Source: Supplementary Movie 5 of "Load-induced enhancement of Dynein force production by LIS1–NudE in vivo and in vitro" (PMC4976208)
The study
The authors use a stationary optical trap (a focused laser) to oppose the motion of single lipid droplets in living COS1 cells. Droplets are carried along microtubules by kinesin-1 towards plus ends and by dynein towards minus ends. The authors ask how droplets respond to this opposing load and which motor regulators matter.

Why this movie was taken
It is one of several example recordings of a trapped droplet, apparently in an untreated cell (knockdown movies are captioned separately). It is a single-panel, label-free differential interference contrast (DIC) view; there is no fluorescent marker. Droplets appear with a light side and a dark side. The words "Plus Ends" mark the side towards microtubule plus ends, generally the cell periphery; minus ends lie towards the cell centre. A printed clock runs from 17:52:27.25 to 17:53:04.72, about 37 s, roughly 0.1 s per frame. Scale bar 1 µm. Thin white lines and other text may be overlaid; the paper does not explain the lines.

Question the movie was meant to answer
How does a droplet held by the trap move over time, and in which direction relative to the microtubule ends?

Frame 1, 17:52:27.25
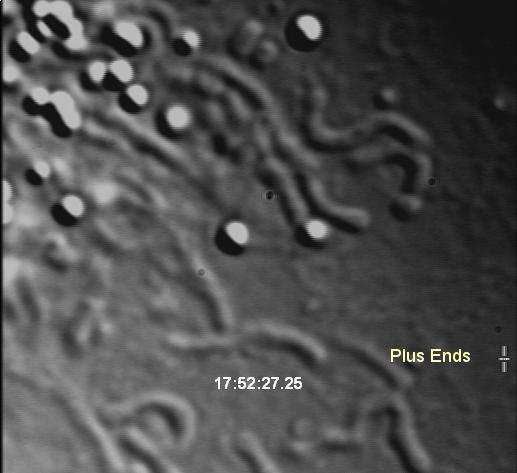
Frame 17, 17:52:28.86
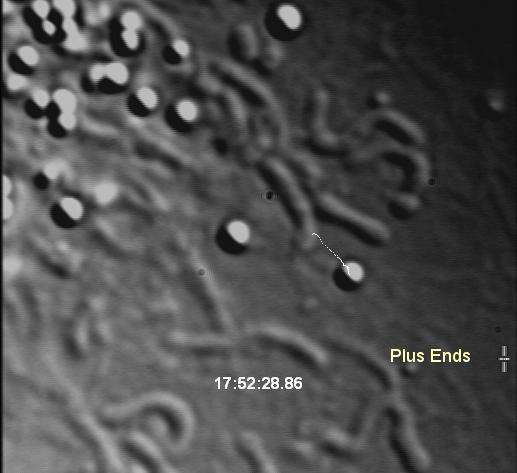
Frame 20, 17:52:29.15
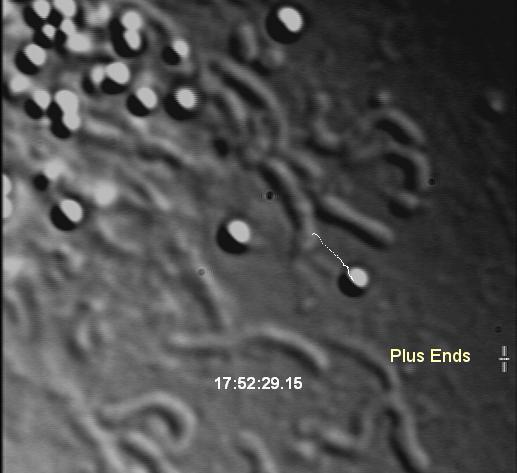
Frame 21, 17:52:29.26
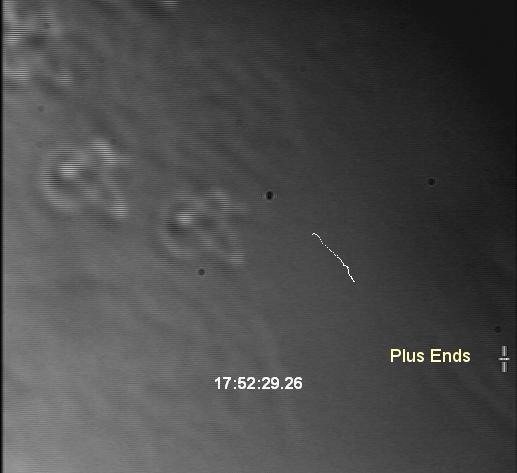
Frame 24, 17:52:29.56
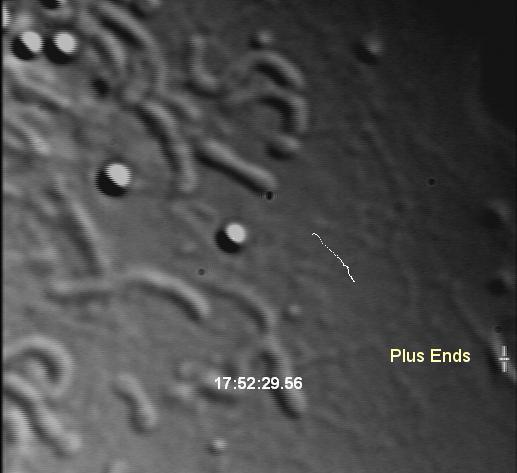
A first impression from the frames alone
The droplet leaves a mitochondrial tip and, after trap escape, returns to what appears to be the same tip. In the first frame the droplet sits at the ends of the two mitochondrial prongs. It runs outward and is trapped. At the end it escapes about 1.6 µm inward and stops against the tip of the bent mitochondrion, which can be followed back to the prong beside its start. The notes treat this tip as a generic obstacle. A return to the same organelle instead raises the possibility of a preferred docking site, a shared microtubule leading to that tip, or a slack tether that recoils. A tether or recoil would also help explain the unusually fast part of the escape (about 3.3-3.9 µm/s). Chance is a serious alternative because this is one event in a mitochondria-rich region.

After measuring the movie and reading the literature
Freed droplet runs back beside a mitochondrion tip
In one recording, a fat droplet that ran away from the end of a mitochondrion and was then held by a laser broke free half a minute later and ran back to near the end of the same mitochondrion, most simply because it went back along nearly the same track.

What cannot be tested comes first. Microtubules, motors and contact proteins are not labelled, and there is one return in one movie. Four other trap movies gave no clear repeat, and in none could both origin and end be judged.

The reader is right about the organelle. The inner mitochondrial prong and its neighbours jump together with the stage, and its tip can be followed almost without a gap up to the escape. The droplet begins in the fork, overlapping the end of that prong, and at the end it lies near the tip of the same prong. The return is not exact: the end is 0.94 µm distal to the start. Nor is a stop shown, since the droplet is slowing and turning when the file ends. Docking, a bump and steering past the tip cannot be told apart.

The simplest account is that the droplet reversed along the same or a parallel track. Its escape is within about 8 degrees of the reverse of the outward run and about 0.3 µm to the side of it, while the trap had shifted it 0.39 µm at capture. Reversal predicts the meeting: within 20 degrees of exact reversal, 86% of end points at this distance fall within a droplet diameter of the hand-placed tip, and 46% as close as observed. On an assumed scale, outward and escape peaks are alike, 2.8 and 3.1 µm/s, so speed does not call for a tether. In the trap the droplet was displaced both ways, more often away from the tip (63 against 25 of 338 frames), and some displacements ended abruptly, like the motor detachments in Fig. 1a.

One measurement goes against this. Before escape the tip and the droplet moved together in x more than time-shifted controls (r = 0.35 over 5-frame steps), while the adjacent shaft and hook did not. There was no such link in y, nor beyond chance over 10 frames. In the displacements examined the tip moved with the droplet in two, lagged in one and showed little or no matching movement in two; in one of the two that moved together, a third droplet beside the prong surged the same way. A shared moving filament, a tether or a common push could each do this, and the movie cannot decide between them.

The paper plots inward escape, two-way attempts and their dependence on dynein regulators, but I found no mitochondrial return. Transport-mediated droplet contact with mitochondria is known. What is left as new is a single end point, with an ordinary explanation the most likely.

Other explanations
1. Chance meeting in a crowded region (compatible with the above). With hand-placed tips, end points 1.5 µm away within +/-20 degrees of exact reversal fall as close to this tip as observed in 46% and within about one droplet diameter in 86%; within +/-60 degrees 17% and 43%. Once it reverses, the meeting is unsurprising.
2. Preferred docking on the mitochondrion: about 10%. For: same organelle, slowing at contact. Against: 0.94 µm mismatch, no observed residence before or after. Not excluded.
3. Mechanical link (tether, or a shared microtubule or matrix that moves both): as a tether pulling the droplet back, about 8%. For: tip-droplet co-motion in x (r = 0.35 at 5 frames; high-passed r = 0.37, axis 0.28, p = 0.03; control organelles near 0). Against: no y correlation (0.02), none at 10 frames beyond chance (0.16, p = 0.34), and many tests were run. In the displacements examined the tip moves with the droplet near frames 203-206 and 357-359, lags it by 2 frames or more at 267, and shows little or no matching movement near 290-293 and 306. In the first, a large free droplet beside the prong moves the same way at the same time, a possible common push. A slack tether would not recoil; a taut one should bias the droplet towards the tip, but most large displacements are to the far side. The true trap centre is not marked, so a constant bias could be missed. Fast escape needs no tether.
4. Release of viscoelastic or microtubule strain adding to speed: possible; the paper mentions speeding up (recoil) after opposition.
5. Wrong mitochondrion or bad stage registration: rejected.

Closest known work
Nearest opened: PMC4976208 (source): trapped droplets escape inward by dynein, two-way attempts, recoil after opposition mentioned. Left over: only that in one movie the escape ended near the mitochondrial tip the droplet had started beside.
PMC9527339 (opened, passages): review of motor-driven droplet motion promoting contact with mitochondria and other organelles; no trapped-droplet return in the passages read.
PMC4809892 (opened, passages): review of optical tweezers for probing tethers at organelle contacts; method idea same, no motor-driven droplet escape in the passages read.
PMC6389287 (opened, passages): VPS13A-positive droplets oscillate slowly, move faster and directionally when free of VPS13A, interrupted on reassociation; no trap.
PMC10662051, PMC5954897 (search abstracts only): cargo reversals from opposing motors.
PMC4704594 (peroxisome-chloroplast tethering): could not be opened, not used.

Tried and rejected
Stage registration first hit its 120 px search limit and was redone. No repeated frames (minimum frame difference 2.9). Escape being unusually fast: rejected.
My earlier statement that tip and droplet share only slow drift was wrong: after removing slow drift a tip-droplet correlation remains in x and in 5-frame steps. Two of the fixed-reference controls in a check tracked poorly (median scores 0.53-0.54), so I repeated the test with moving references and examined displacements frame by frame. Among the other structures in a check a few isolated correlations also reach p < 0.05 (hook y at 10 frames 0.22; Y-shaped mitochondrion y at 1 frame 0.16).
Sister movies: s5 and s7 begin with the droplet already at the trap position, s5 ending near a mitochondrial bundle and s7 beside another droplet; s10 fades from focus; s8 is crowded. s2 was fluorescence.

